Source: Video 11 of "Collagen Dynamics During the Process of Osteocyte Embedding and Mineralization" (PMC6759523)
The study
The authors make mice carrying both a fluorescent collagen and a red reporter for cells of the osteocyte lineage, grow primary calvarial (skull bone) cells from 7 to 8 day old pups in medium that promotes bone nodule formation and mineralization, and film them for up to two weeks.

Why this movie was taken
It is one of several examples used to follow single reporter-positive cells together with the collagen matrix around them. Green is GFP-tagged type I collagen; red/orange is tdTomato switched on by Dmp1-Cre, which marks preosteocytes, osteocytes and some late osteoblasts. Cells without the reporter are not visible. Single merged panel, widefield fluorescence, 20x objective, one image every 30 min; the printed clock runs from 6.0 to 9.0 days of culture. The white arrowhead marks one red cell chosen by the authors. No scale bar is visible in the frames seen.

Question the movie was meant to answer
How do the marked cell's position, shape and movement, and the collagen around it, change over these three days?

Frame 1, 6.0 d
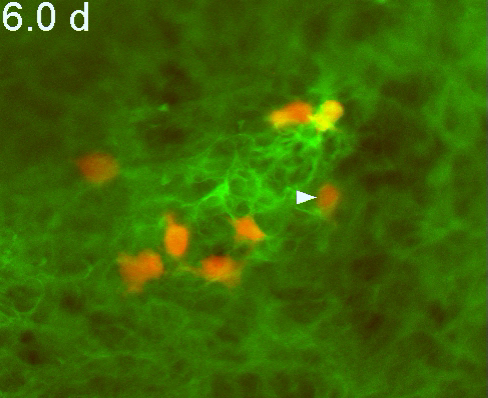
This culture is building bone in a dish. Osteoblasts secrete type I collagen, which assembles outside the cells into fibrils, and some cells then switch on Dmp1, become surrounded by matrix and grow dendrites as they turn into osteocytes, while the matrix mineralizes. GFP-collagen reports the matrix, plus any collagen still inside cells. Because Cre recombination is permanent, tdTomato records that a cell has entered this lineage, not how mature it is. The movie asks whether a cell is passively buried or keeps moving and reshaping while its collagen changes.

At day 6, a local collagen network has already formed: a patch of bright, branching fibres stands out from the diffuser matrix, with rounded gaps probably occupied by cells lacking the reporter. About eight tdTomato-positive cells lie mostly around its border, so commitment is patchy and close to organized matrix. Several have short, blunt extensions, but no long dendritic network is visible. The marked cell sits at the patch's edge, compact and oval, with fibres reaching its side. Its weaker tdTomato could mean recent activation or simply a different depth. Two cells at the patch's far end overlap strong GFP, either from collagen inside them or matrix above or below; widefield cannot separate these, nor prove that any cell is embedded.

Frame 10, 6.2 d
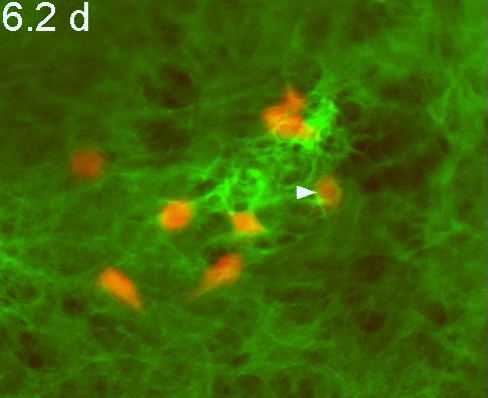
The Dmp1-lineage cells are still motile and changing shape within hours, each in its own way, so entering the lineage has not fixed them in place. One cell below the collagen patch withdraws its process, rounds up and moves toward the network. Its two lower neighbours lose their blunt extensions and become spindle-shaped, one of them shifting away from the patch. The angular cell touching the fibres barely moves, probably because it is anchored there by adhesions.

At the far end, the strongly overlapping cell slides against its partner, but the bright GFP stays behind. Much of that signal was therefore matrix rather than collagen inside the cell, which settles part of the earlier uncertainty.

The central fibres also rearrange into a shorter, denser tangle, perhaps because cells pull on them, though a focus shift midway also sharpens the surrounding fibres, so new deposition cannot be inferred. The marked cell stays compact at the patch edge, with collagen along its lower side.

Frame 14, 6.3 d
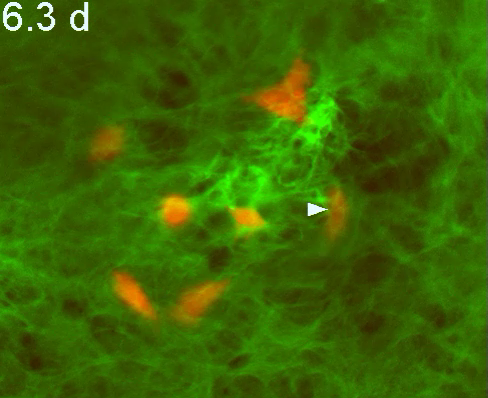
The marked cell now switches from sitting still to crawling: over about two hours it stretches from a compact oval into a spindle and slides along the patch border, away from the far-end pair. The bright collagen that lay against its lower side stays put and ends up beside its upper end. That collagen is therefore fixed matrix the cell moves past, and the cell is not yet locked in. Elongation along the travel path suggests actin-driven migration with changing adhesions.

The far-end pair also pulls off the dense collagen, extending pointed processes outward and uncovering nearly all of it, which strengthens the view that this signal is extracellular. A lower spindle cell leaves the patch and exposes a collagen-poor gap, either a space it had occupied or one holding an unlabelled cell.

The angular and round cells beside the fibres hardly shift, and the network keeps its pattern, so this motility does not visibly remodel it over two hours.

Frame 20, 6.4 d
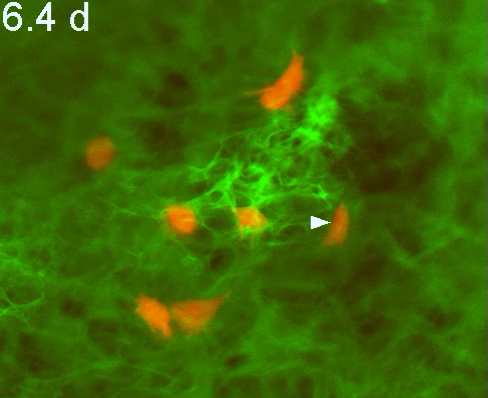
The marked cell completes a crawling step by pulling in its rear. Its upper end withdraws from the collagen tip while its lower end barely advances, leaving a shorter, wedge-shaped cell clear of the bright fibre. This fits actomyosin contraction after rear adhesions release; the cell is still at the border, not enclosed.

The angular cell behaves differently. It holds its place against the network and extends several fine processes from its lower side that persist for hours. They may be early dendrites or exploratory protrusions, but they show that anchorage does not mean inactivity. The round cell shifts slightly and becomes oval.

The far-end pair retracts its broad extensions and packs into a single crescent, leaving the dense collagen behind. Below the patch, the left spindle cell shortens and moves against its neighbour, which broadens while keeping a pointed process toward the patch; whether they form junctions is unknown.

Collagen now outlines rounded spaces between cells more clearly, but the background blurs simultaneously, so focus may explain this.

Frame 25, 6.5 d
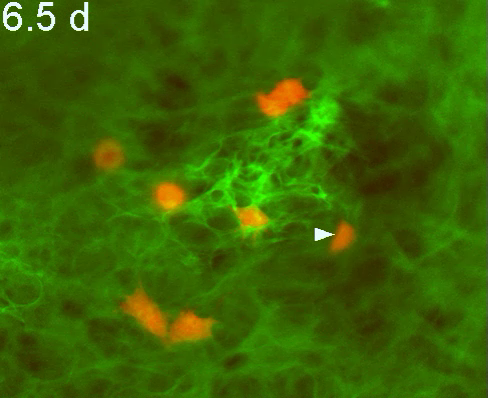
The round cell that had barely moved now travels about two-thirds of its own diameter up the patch border in about two and a half hours, nearly all of it within the first hour and a half, then settles against the end of a collagen strand. It stays rounded, with no visible leading process, so this looks more like weakly adhesive, contraction-driven movement than the marked cell's spindle crawling, though pushing by unlabelled neighbours is possible. The fibres keep their pattern as it passes, so any traction on them is too weak to reshape the network.

The marked cell keeps shortening, mainly by drawing in its upper end, and advances only slightly. It is now compact, still outside the bright fibres. The angular cell holds its position and fine lower processes, supporting stable anchorage.

The far-end pair withdraws its pointed tip, briefly shows a cleft between its two bodies, and turns broadside with one end toward the dense collagen. Below the patch, one cell lengthens as its neighbour retracts its patch-facing process, showing how short-lived these extensions are.

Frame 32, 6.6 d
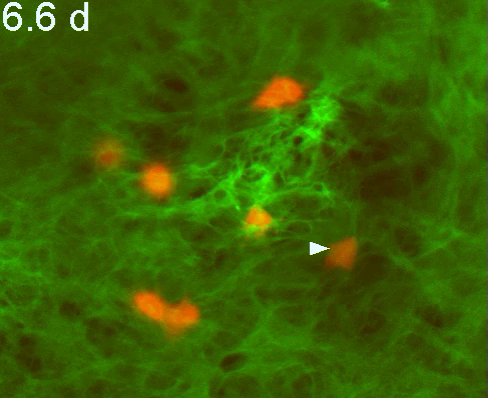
The angular cell releases part of its grip on the network, so its anchorage was strong but not permanent. Within about an hour its upper corner lets go and the cell rounds slightly and shifts away, leaving a short bright collagen stub where that corner had touched. This fits adhesion turnover with actomyosin retraction, and it corrects the earlier reading of stable anchorage. Its lower fringe persists, though the fine processes are less distinct.

The marked cell resumes travel away from the patch. It narrows and sends a pointed process ahead, then spreads into a wider, fainter wedge. The dimming probably reflects thinning or a depth change rather than reporter loss. It is still not visibly enclosed.

The round cell leaves the strand end, so its stop there was temporary. A broader collagen band now runs just below it; uncovering, traction or sharper focus could explain this better than new synthesis.

Below, the left cell retracts its process while its neighbour moves against it, closing their gap; the far-end pair stays compact.

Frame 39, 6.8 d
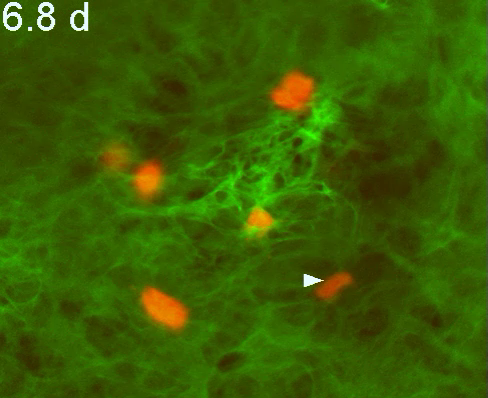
The marked cell keeps migrating away from the collagen patch, advancing steadily by about its own length over the interval. It draws in its wide wedge to become a slim rod set obliquely to its path, so elongation along the travel axis is not required for movement. A thin, arched fibre near its former upper corner stays behind, more distinct now, though focus could explain that. The cell is entering diffuse matrix, with no visible enclosure.

The far-end pair swings back toward the dense collagen. A process retracts and a cleft reappears before the bodies pack together again, showing that they remained two cells and that leaving dense matrix is reversible. The lower pair also loses its cleft and shortens into one oval; overlap in depth is likelier than fusion.

The round cell moves up, then reverses and briefly elongates as its faint neighbour approaches, suggesting exploration rather than directed travel. The angular cell holds still, so its partial release has paused, and the network keeps its pattern.

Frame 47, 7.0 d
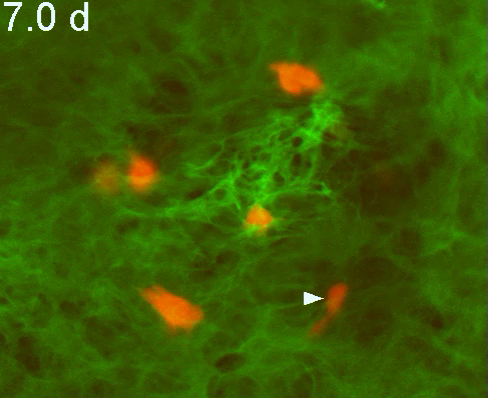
The marked cell switches from moving its body to sending out a process. It first shortens from a rod into a compact wedge, pauses, then over the last two hours or so extends a thin tail about as long as its body, pointing away from the patch. The body advances only slightly, so this is more likely a leading process than a trailing tail. A first dendrite is possible, but only persistence would show that. The surrounding collagen remains diffuse, with no visible enclosure.

The angular cell keeps its place but has now drawn in most of the fine tdTomato-positive processes below it, leaving mainly a GFP-collagen fringe there. Those processes lasted many hours without becoming stable dendrites.

The far-end pair leaves the dense collagen again and extends a point outward, so its return was temporary. The round cell's faint neighbour shifts around it within about an hour. Below, the oval widens at one end and keeps a tapered process, perhaps as overlapping cells slide apart.

The network holds its pattern. Two very faint tdTomato patches emerge beside the dense collagen, either newly recombined cells or cells from another depth.

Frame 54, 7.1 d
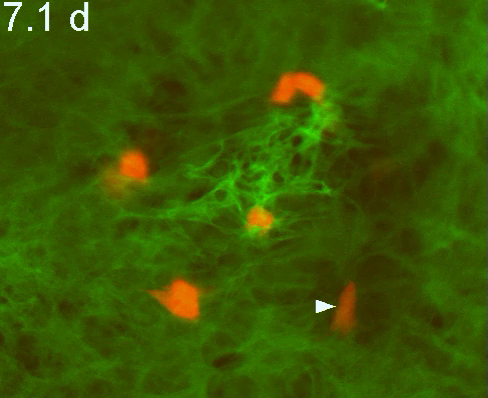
The marked cell abandons its long process instead of building on it. The tail lasts two to three more hours, thins, and is gone by the end, leaving a slim wedge with a broad lower end. The body shifts sideways rather than along the tail, so this was probably a failed exploratory protrusion, not a stable first dendrite or the lead for migration. The collagen around the cell stays diffuse.

The angular cell remains fixed while its neighbours reshape. Its lower fringe now carries GFP-collagen with almost no tdTomato, so pericellular fibrils remain where its fine cell processes had been. With network above and fibres below, it is a better candidate for embedding than the marked cell, though widefield cannot show enclosure.

The far-end pair bends within about an hour, sending a limb toward the patch, then shortens it into an arch. The lower cell mass broadens, edges toward the patch and ends with a second fine process, while the round cell shifts over its faint neighbour. The network's pattern persists, so this activity still causes little visible remodelling.

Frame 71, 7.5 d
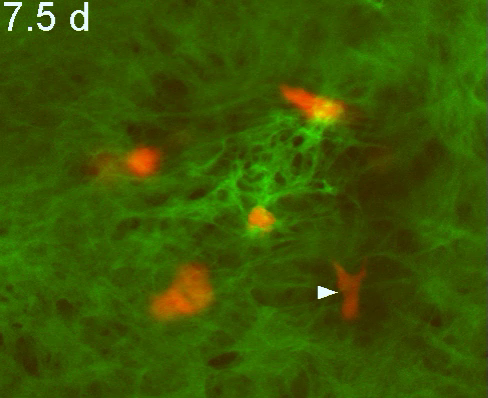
The marked cell reverses its polarity and branches. It holds its slim wedge for about three hours, then within roughly an hour and a half its patch-facing end splits in two. The fork persists about four hours and sharpens into two thin prongs as the body shifts slightly back toward the patch. Two competing leading protrusions or early dendrites would both fit. The branch has outlasted the earlier tail, but the cell is still moving in collagen-poor surroundings.

The far-end pair straightens from its arch, and one end slides back over the dense collagen within a couple of hours and stays there while the other tapers outward. The renewed GFP overlap is therefore probably reoccupied matrix, not new synthesis. The round cell becomes a spindle, separates from its faint neighbour, then rounds up nearer the network. The lower mass loses its processes and again shows a cleft, supporting overlapping cells rather than fusion.

The angular cell, its lower collagen fringe and the network remain in place, so it is still the stronger embedding candidate.

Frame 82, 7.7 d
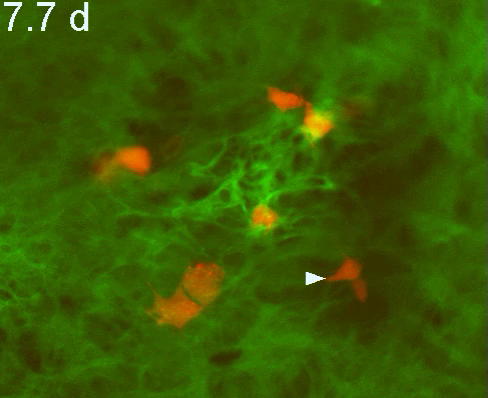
The marked cell gives up its fork and turns: its patch-facing end bends toward the angular cell's side, then forms a wedge with one pointed process within about three hours. That process persists while the body edges toward the patch and narrows at a waist. The branch was therefore probably a choice between leading edges rather than early dendrites, although the waist could also hide a second, overlapping cell.

A temporary focus change blurs the angular and marked cells together with the network but leaves the round cell and far-end pair sharper. The angular and marked cells thus lie near the network's depth, while the round and far-end cells crawl at another level. This strengthens the angular cell's case for embedding, but the marked cell's continued turning shows that sharing the network's depth does not immobilize a cell. The network returns with much the same pattern.

The far-end cells pull apart to a thin bridge. GFP stays with the inner cell as it moves, so some may be intracellular or pericellular collagen, weakening my "reoccupied matrix" reading. Below, a sharp cleft confirms two bodies, one with spiky protrusions, and the round cell moves back against its neighbour.

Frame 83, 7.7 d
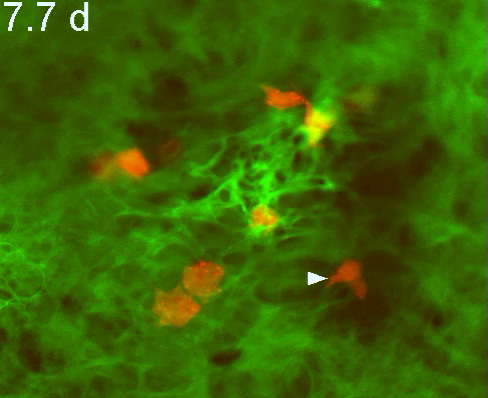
The lineage cells make small shape changes over what is probably a single half-hour step, while the collagen architecture holds. Dense GFP-collagen brightens but the collagen-poor spaces darken at the same moment, all in fixed proportion, and the fibres and gaps keep their pattern. Deposition and removal could not be coordinated everywhere this quickly, so a change in imaging or display contrast, or fresh medium lowering background and raising GFP fluorescence, is more likely. The stronger GFP over the inner far-end cell and below the angular cell therefore cannot be read as secretion, nor the deeper gap beside the marked cell as matrix loss.

The marked cell draws its lower lobe closer and its waist fills in, while the process pointing toward the lower pair stays. This favours one constricted cell over two overlapping ones and fits contraction of its rear, though the body has barely advanced.

Below the patch, the spiky cell pulls in its longest protrusions and rounds up, leaving a narrow contact with its neighbour. The far-end cells keep their thin bridge while the outer one sharpens an outward point. The angular cell remains anchored in the network.

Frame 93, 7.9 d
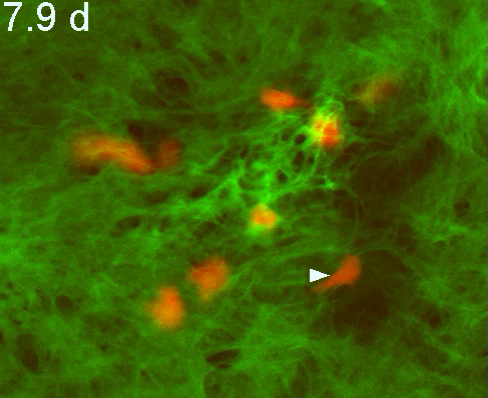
The marked cell works through a three-cornered shape toward a single taper. Over about four hours it draws its lower lobe into the body while the process pointing toward the lower pair lengthens, and a fine spike comes and goes at its patch-facing upper end before leaving that end blunt. The waist disappears without a second body emerging, confirming one cell. Competing protrusions resolving into one leading edge would fit, but the body barely advances, so dendrite-like extension remains possible. It still borders a collagen-poor space.

The lower pair loses its contact and opens a clear gap, so any junction was weak or temporary. The round cell and its faint neighbour become one curved band reaching toward another faint cell, probably by overlap. These cells blur as the fibres sharpen, placing them at another depth from the network, where the angular cell remains fixed.

At the far end, the bridge is no longer visible, through breakage or defocus. The inner cell shifts slightly, and GFP resolves into fibrils arching over its trailing side, favouring pericellular matrix over intracellular collagen. The network's pattern persists; newly distinct fibres and gaps mainly reflect focus.

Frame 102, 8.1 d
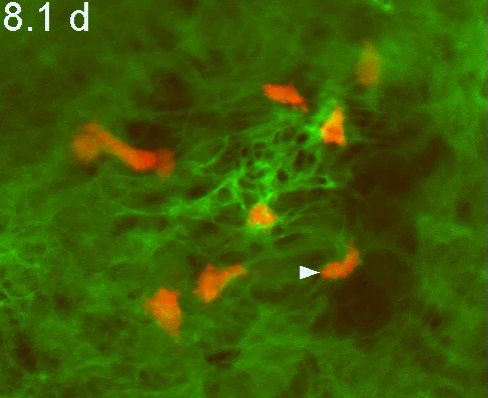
The marked cell gains collagen signal of its own as it gives up the process that had seemed to set its direction. It draws in the point toward the lower pair over the first hour or so while its opposite end narrows and curves upward, leaving a crescent along the rim of the collagen-poor space with little net travel. GFP-collagen over the body, barely above its surroundings at first, rises about threefold over some four hours of steady focus and follows the cell's outline, while the similarly bright lower pair gains less. Collagen accumulating inside the cell or on its surface fits best, though fibres just above or below cannot be excluded.

The inner far-end cell briefly sends out two small processes, withdraws them, and edges outward as a triangle. Dense GFP-collagen stays at its former side, supporting extracellular matrix as most of that overlap. A clear gap now separates it from its partner, so the bridge really was lost. One lower cell extends a process toward the patch.

The angular cell and the network's pattern hold. A late focus change sharpens the lower, round and far-end cells while the surrounding fibres blur and the network changes little, again placing those cells at another depth.

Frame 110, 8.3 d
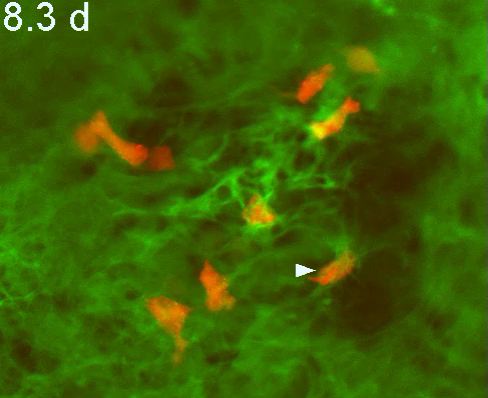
The marked cell stays at the rim of the collagen-poor space with a coarse mesh of GFP-collagen over its body, joined to a small tuft at its upper end. The signal strengthens slightly over the first hour or two, then holds. The cell straightens from a crescent into a short spindle and pushes a fine point from its lower end with little net travel. A fibrillar texture favours pericellular matrix over collagen still inside the cell, so it may be building or gathering a coat, an early step toward embedding; widefield cannot show that the mesh encloses it.

The angular cell, fixed for days, puts out a small lobe late in the interval that ends as an upward projection along a network fibre. The body holds its place, so this is local protrusion by a matrix-held cell, possibly an early dendrite.

Across the dense collagen from the inner far-end cell, its neighbour forks, moves along the outward branch, and leaves a thin trailing tail, a complete crawling cycle in roughly two to three hours. The inner cell slides back over collagen already bright beside it and stretches outward, so the renewed overlap is probably reoccupied matrix.

Below, one cell swaps its patch-facing process for a new upward point, and its neighbour extends a tail away from the patch. The network softens with focus but keeps its pattern.

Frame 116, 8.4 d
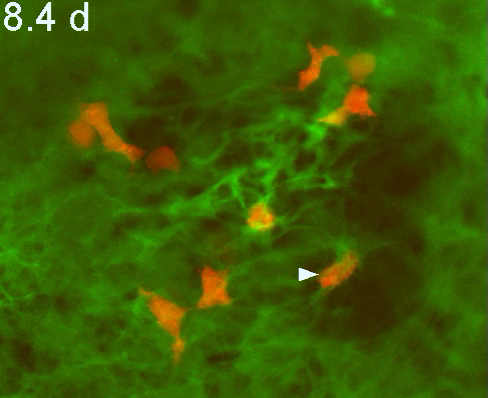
The inner far-end cell crawls off the dense collagen in a classic sequence. Its outward end advances and puts out spiky protrusions, then the body flows into that end over the last hour or so, leaving a thin tapered rear. The bright collagen tuft is uncovered in place, supporting reoccupied matrix over new secretion, although GFP still overlaps the tail and some pericellular collagen could remain there. Across the collagen, its neighbour forks again at its outward end.

The angular cell withdraws its upward projection early, briefly shows a small lobe on its lower side, then rounds up where it sits. My possible early dendrite was therefore a short-lived protrusion. GFP-collagen now rims much of the rounded cell, consistent with a close-fitting matrix pocket, though widefield cannot prove enclosure.

The marked cell also draws in its fine point, briefly puts out a hair-thin thread from its upper end, and becomes a blunt rod. The GFP-collagen mesh stays on its body and its upper end stays at the tuft, so this matrix association is outlasting its protrusions. Below, one cell becomes four-cornered while its neighbour grows a new process. The round cell's band separates from the faint cell, so any contact there was temporary.

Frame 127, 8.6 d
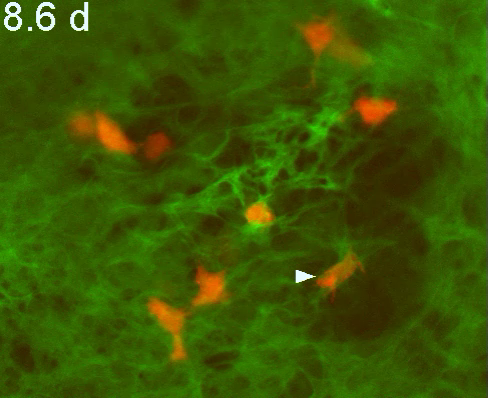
The inner far-end cell finishes its crawl by pulling in its rear. Over several hours its tapered tail thins to a faint thread while the body moves outward and broadens into a wedge. The bright collagen stays where the tail had lain and the GFP overlap shrinks to almost nothing, so little, if any, pericellular collagen travelled with it. Across the collagen, its neighbour loses its fork and draws its body outward, leaving a long, thin, beaded tail. The tail probably marks rear adhesions that have not yet released, rather than a dendrite.

The marked cell barely moves, now that GFP-collagen mesh covers it and its upper end sits at the tuft, but late in the interval it sprouts short points at both ends. The mesh persists where the far-end cell shed its collagen overlap by moving on, which fits matrix staying with a cell that has stopped. Only persistence would make the points early dendrites.

The angular cell stays put, but its GFP rim now shows mainly below it as the network sharpens, so my close-fitting pocket is less certain. Below, one cell extends a long process toward the marked cell and withdraws it within hours, while its neighbour loses its patch-facing point. The network keeps its pattern.

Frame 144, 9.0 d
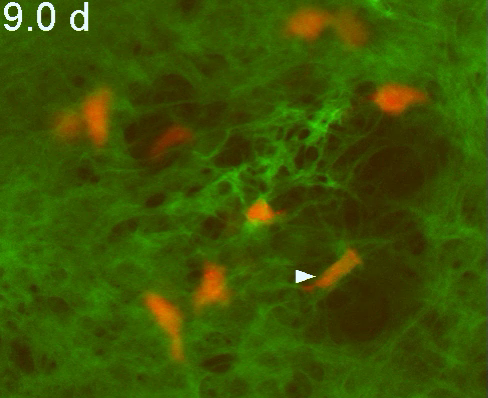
The marked cell ends the movie nearly stationary and clothed in GFP-collagen. It straightens into a rod, and the GFP over it comes to match that outline closely, so the collagen is probably on or in the cell rather than a chance overlap. Its lower point shrinks to a stub within about an hour, but the two short points at its upper end persist in changing lengths for about eight hours, and a thin process grows from its lower end and lasts about six hours, to the final frame. These are its best candidates for early dendrites, though the upper points are shortening at the end. It still borders collagen-poor space, and enclosure cannot be shown.

The angular cell also extends a small pointed process in the last few hours, while its body and the collagen below it stay put. Beside the round cell's band, a faint tdTomato cell now sits within a rounded collagen-poor space, which could be a lacuna-like pocket or simply a gap at another depth.

The inner far-end cell pulls in its tail, stretches outward, then shortens farther from the dense collagen. Its neighbour's beaded tail also disappears, supporting rear adhesion over a dendrite, though that cell blurs. The lower pair touches, then separates.

Over three days, lineage cells repeatedly moved and reshaped against a largely persistent network; Dmp1-lineage entry did not mean immediate burial.

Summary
This culture assembles bone-like matrix: osteoblasts secrete type I collagen, and some cells enter the Dmp1 lineage before possible burial as osteocytes. At day 6.0, about eight tdTomato-positive cells lay mostly around a branching GFP-collagen network. Most remained motile through day 9.0, crawling, rounding up and repeatedly losing protrusions, probably through actomyosin contraction and adhesion turnover. A few fainter lineage cells became visible later, by new recombination or by changing depth. In bone chip cultures too, cells carrying this permanent Dmp1-Cre label crawl (PMC3765403).

The marked cell left the network border from 6.3 d and was farthest from its start, about three compact cell lengths, at 7.2 d. It forked from 7.3 d, turned back, and settled beside a collagen-poor space by 8.1 d. As it settled, GFP-collagen appeared over its body and stayed. The far-end cells left and revisited dense collagen, which stayed behind, so most of that GFP was extracellular. The angular cell shifted only slightly and kept collagen beneath it.

The network's broad pattern persisted, although it dimmed more than the surrounding matrix, and an abrupt contrast change at 7.7 d limits comparison across that point. Neither embedding nor mineralization was demonstrated.

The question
The movie answers most of it. Position and shape are clear: compact at the network edge (6.0 d), a slim wedge at its greatest distance (7.2 d), forked while returning (7.5 d), a crescent (8.1 d), and a rod with a thin lower process (9.0 d). Movement was intermittent and reversible, then nearly stopped: after 8.1 d the cell moved only about a fifth of its length in 21 hours.

The collagen around it changed in two phases. The first contact stayed behind as the cell left, and little GFP exceeded the background over it through the following day. From about 7.9 d GFP over the cell rose about fourfold above its surroundings by 8.2 d, first cell-shaped in steady focus, then as a fibrillar mesh that persisted to 9.0 d. Arrest and collagen gain therefore coincided. Widefield cannot separate collagen inside the cell, on its surface, or just above or below, nor show enclosure. Two upper points and a lower process lasted many hours at the end, but no stable dendrite was established.

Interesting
The marked cell gains collagen signal just as it stops travelling. It may assemble a pericellular coat that holds it, or stop first and then collect matrix. Confidence is high for the coincidence, low for cause. Confocal stacks with a membrane dye, plus blocking collagen secretion or integrins as the signal appears, would separate these.

Rounded collagen-poor spaces become distinct beside the marked cell, and a faint lineage cell ends inside another. Dark areas were already present at 6.0 d and deepened gradually before the contrast change at 7.7 d exaggerated them. Cells may push matrix aside or degrade it; focus, bleaching or mineral are alternatives. Confidence is moderate that the spaces became more distinct, low on cause. Mineral dyes and MMP inhibition would help.

The angular cell stays nearly fixed while other lineage cells roam. Stronger adhesion or earlier embedding could explain this. Confidence is high for the difference in motility, low for embedding. Three-dimensional imaging, integrin blocking, and E11/podoplanin and sclerostin staining would test it.

